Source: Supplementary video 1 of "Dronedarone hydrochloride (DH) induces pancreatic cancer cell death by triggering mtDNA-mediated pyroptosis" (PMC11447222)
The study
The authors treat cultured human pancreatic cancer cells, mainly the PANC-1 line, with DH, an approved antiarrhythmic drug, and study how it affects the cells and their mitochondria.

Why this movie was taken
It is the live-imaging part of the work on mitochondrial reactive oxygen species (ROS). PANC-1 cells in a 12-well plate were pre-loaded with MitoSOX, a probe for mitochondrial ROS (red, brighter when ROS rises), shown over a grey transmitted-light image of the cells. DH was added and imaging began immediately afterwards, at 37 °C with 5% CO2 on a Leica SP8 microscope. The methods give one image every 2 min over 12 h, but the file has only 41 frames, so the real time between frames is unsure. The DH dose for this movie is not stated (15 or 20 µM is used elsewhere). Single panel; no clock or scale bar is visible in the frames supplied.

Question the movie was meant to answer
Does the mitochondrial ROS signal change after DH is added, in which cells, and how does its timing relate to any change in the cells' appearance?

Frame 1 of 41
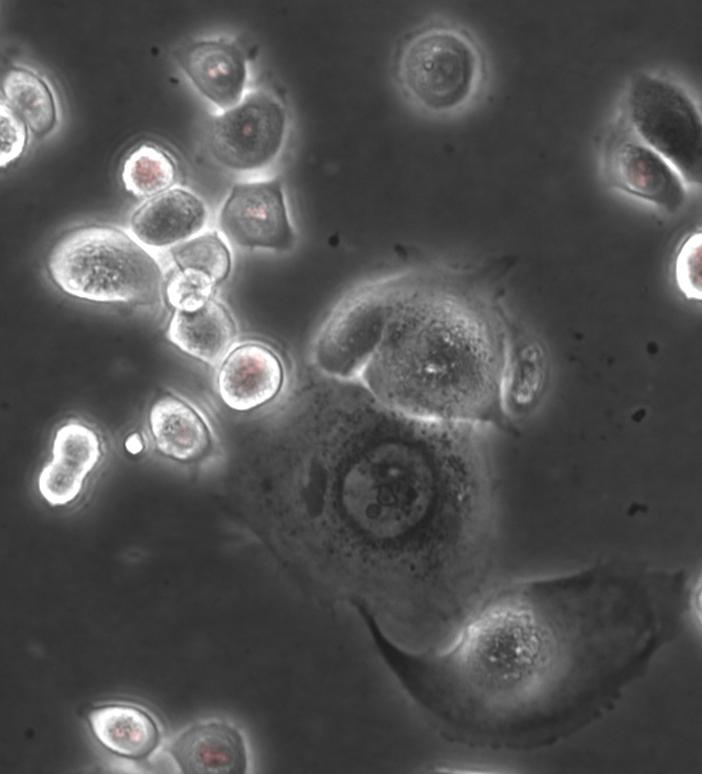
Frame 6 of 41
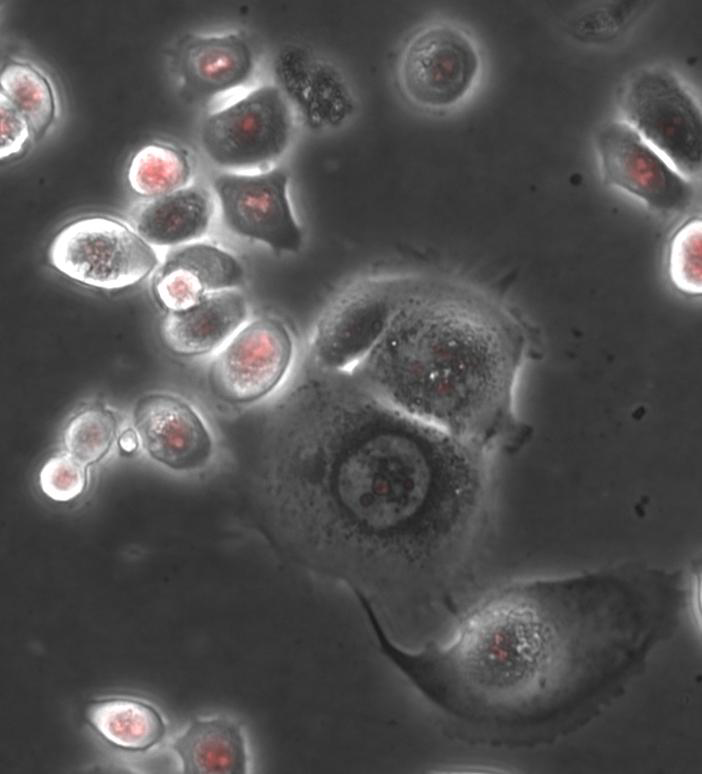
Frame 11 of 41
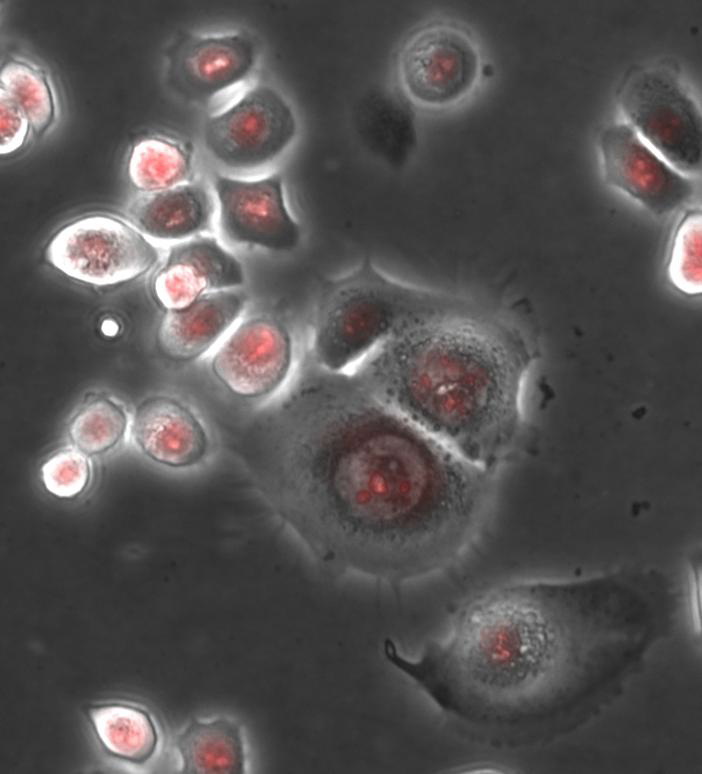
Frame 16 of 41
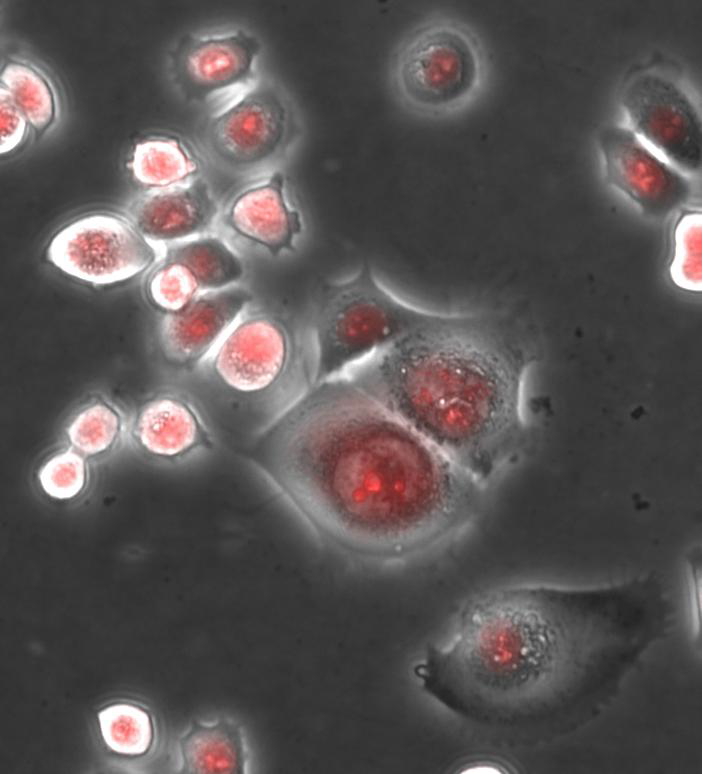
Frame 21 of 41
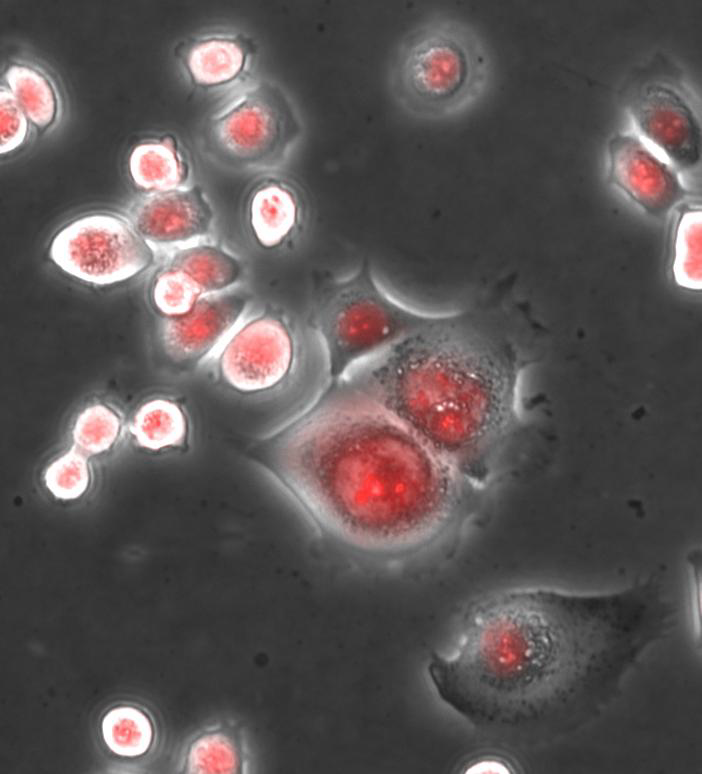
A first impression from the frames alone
The 'mitochondrial' probe never shows a resolvable mitochondrial pattern; signal goes from nucleolus-like bodies to nucleus to cytoplasmic haze. Seen: signal in the largest cell starts in discrete bodies inside the clear nucleus (frames 6-7), then appears in nucleoplasm and perinuclear cytoplasm (9-11). The isolated cell stays mainly central to frame 41 while its thin granular periphery stays dark. No filamentous or punctate peripheral network is visible in these thin cells. Known: oxidised MitoSOX fluoresces more on nucleic acid and the cation can leave depolarised or overloaded mitochondria. Inference: total brightness here may track depolarisation and redistribution as much as superoxide, which bears directly on the use of the movie as a mitochondrial ROS record. Limited resolution and overlay display could hide a weak network.

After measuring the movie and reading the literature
"Mitochondrial" ROS dye lights up nucleoli and nucleus
In three of three flat dronedarone-treated cancer cells that could be read in one movie, a dye meant to report mitochondrial oxidants became visible first as spots in a central, nucleus-like region, in one cell clearly on nucleolus-like bodies, so its brightness alone does not measure mitochondrial oxidants; why it sits there was not tested.

The cause of this pattern is untested: there is no vehicle movie, potential dye, mitochondrial marker or product analysis. What can be checked is where the dye shows.

MitoSOX should gather in polarised mitochondria and redden there. In the three flat cells that can be read, first visible red is instead focal and central in 3 of 3, measured in one and judged by eye in two. In the measured giant, red is absent to frame 5, then appears at frame 6 on phase-dark, nucleolus-like bodies inside a clear nucleus. At frame 7 these give 8-22 while 99% of 3100 other positions in and around the cell are at or below 0.2. Nucleoplasm and a perinuclear arc become visible at frame 8.

Two parts of the first reading do not hold as written. The stepwise order is unproven: nucleoplasmic and perinuclear curves are nearly affine copies of the nucleolar curve (R2 0.988-0.998, negative intercepts), as parallel rises crossing a display or codec floor would be. And 'never mitochondrial' holds only for a bright network: colour is subsampled and blocky, and injected networks of 10-20 red levels were largely lost or blurred, while 60 levels was recovered in most settings. Perinuclear red from frame 8 could include mitochondria.

The paper's figures give partial support. Its MitoSOX-only panel of this field at 60 min shows intranuclear spots and haze. In Fig. 4C many vehicle cells are dim rings or crescents and DH cells are filled discs with bright spots, though by eye, uncounted, and with dye loaded after 12 h of drug. Against a pure drug effect, some small cells in the movie already have central spots at frame 1. The text comments on none of this and reads the movie as mitochondrial ROS before death.

The location is best explained by known chemistry: MitoSOX gains 20-25-fold on DNA (PMC6278870). The nearest paper, a methods review, already warns that loss of potential lets products bind nuclear DNA and raise signal independently of superoxide (PMC12271852). DH is described as an uncoupler, so depolarisation is plausible, about even odds. Overload or autoxidation, and real superoxide whose product leaves mitochondria, remain open; the DCFH rise and ddC block are compatible with real ROS.

What is left as new is small: one field, dronedarone, nucleolus-like bodies visible first. Total brightness in this movie should not be taken alone as mitochondrial superoxide. The deciding experiment is the same movie with TMRM, a mitochondrial marker, vehicle and FCCP.

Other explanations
1. Probe overload, autoxidation or light oxidation with nucleic-acid binding, independent of DH: about 25%. For: spots already at frame 1 in some small cells; time-lapse dose not stated; smooth rise. Against: vehicle cells in Fig. 4C are mostly dim and non-nuclear by eye, under a different protocol. Needs a vehicle movie.
2. Real mitochondrial superoxide rise, product then leaving for the nucleus: about 20% as the main cause, and can coexist with depolarisation. For: DCFH rise, ddC block, perinuclear red from frame 8. Against: no resolved mitochondrial stage, but a dim one would be missed.
3. Out-of-focus mitochondria over the nucleus: under 5% in the giant, where red follows discrete intranuclear bodies; not excluded in the neighbour, the isolated cell or rounded cells.
4. Compression or saturation artefact: under 2% for the giant's nucleolar focus; but likely for the apparent order and for rings and holes in bright rounded cells.
5. Late membrane rupture admitting dye: unlikely for onset, since red starts at frame 6 and full rounding comes at frame 29. The giant's margin is already changing by about frames 9-12, so 'before any shape change' is not claimed.

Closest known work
Nearest: PMC12271852 (opened), methods review: loss of potential reduces MitoSOX accumulation, and oxidised products may redistribute and bind nuclear DNA, raising signal independently of superoxide. Same pattern and caveat. Left as new: only one instance, with dronedarone in PANC-1, and nucleolus-like bodies visible first.
PMC6278870 (opened): MitoNeoD; MitoSOX gains 20-25-fold on DNA, nuclear relocation of such salts cited as known. Same mechanism, no drug.
PMC9599583 (opened): PQ cation moves from mitochondria to nucleoli under CCCP. Same destination, different dye made for the purpose.
PMC5937758 (opened in part): CCCP raises MitoSOX and depolarises neurons; location not addressed in the passages read.
PMC6912540 (listing only, not opened): MitoSOX HPLC.
Searches found no dronedarone case; coverage is titles and abstracts of open papers only.

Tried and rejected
Stepwise nucleolus > nucleus > cytoplasm spread: not supported as an order, curves are affine copies over a floor. Absence of any network: narrowed to absence of a bright one after injection tests. Red versus phase-dark perinuclear granules: r -0.06 to -0.27, weak, does not decide. Fixed-box onset counts in nine cells: discarded, boxes off-centre and cells moving, so no count is claimed beyond three flat cells. First codec run gave no output, repeated in checks. Tests needed but impossible here: vehicle movie, TMRM, mitochondrial marker, FCCP, HPLC.

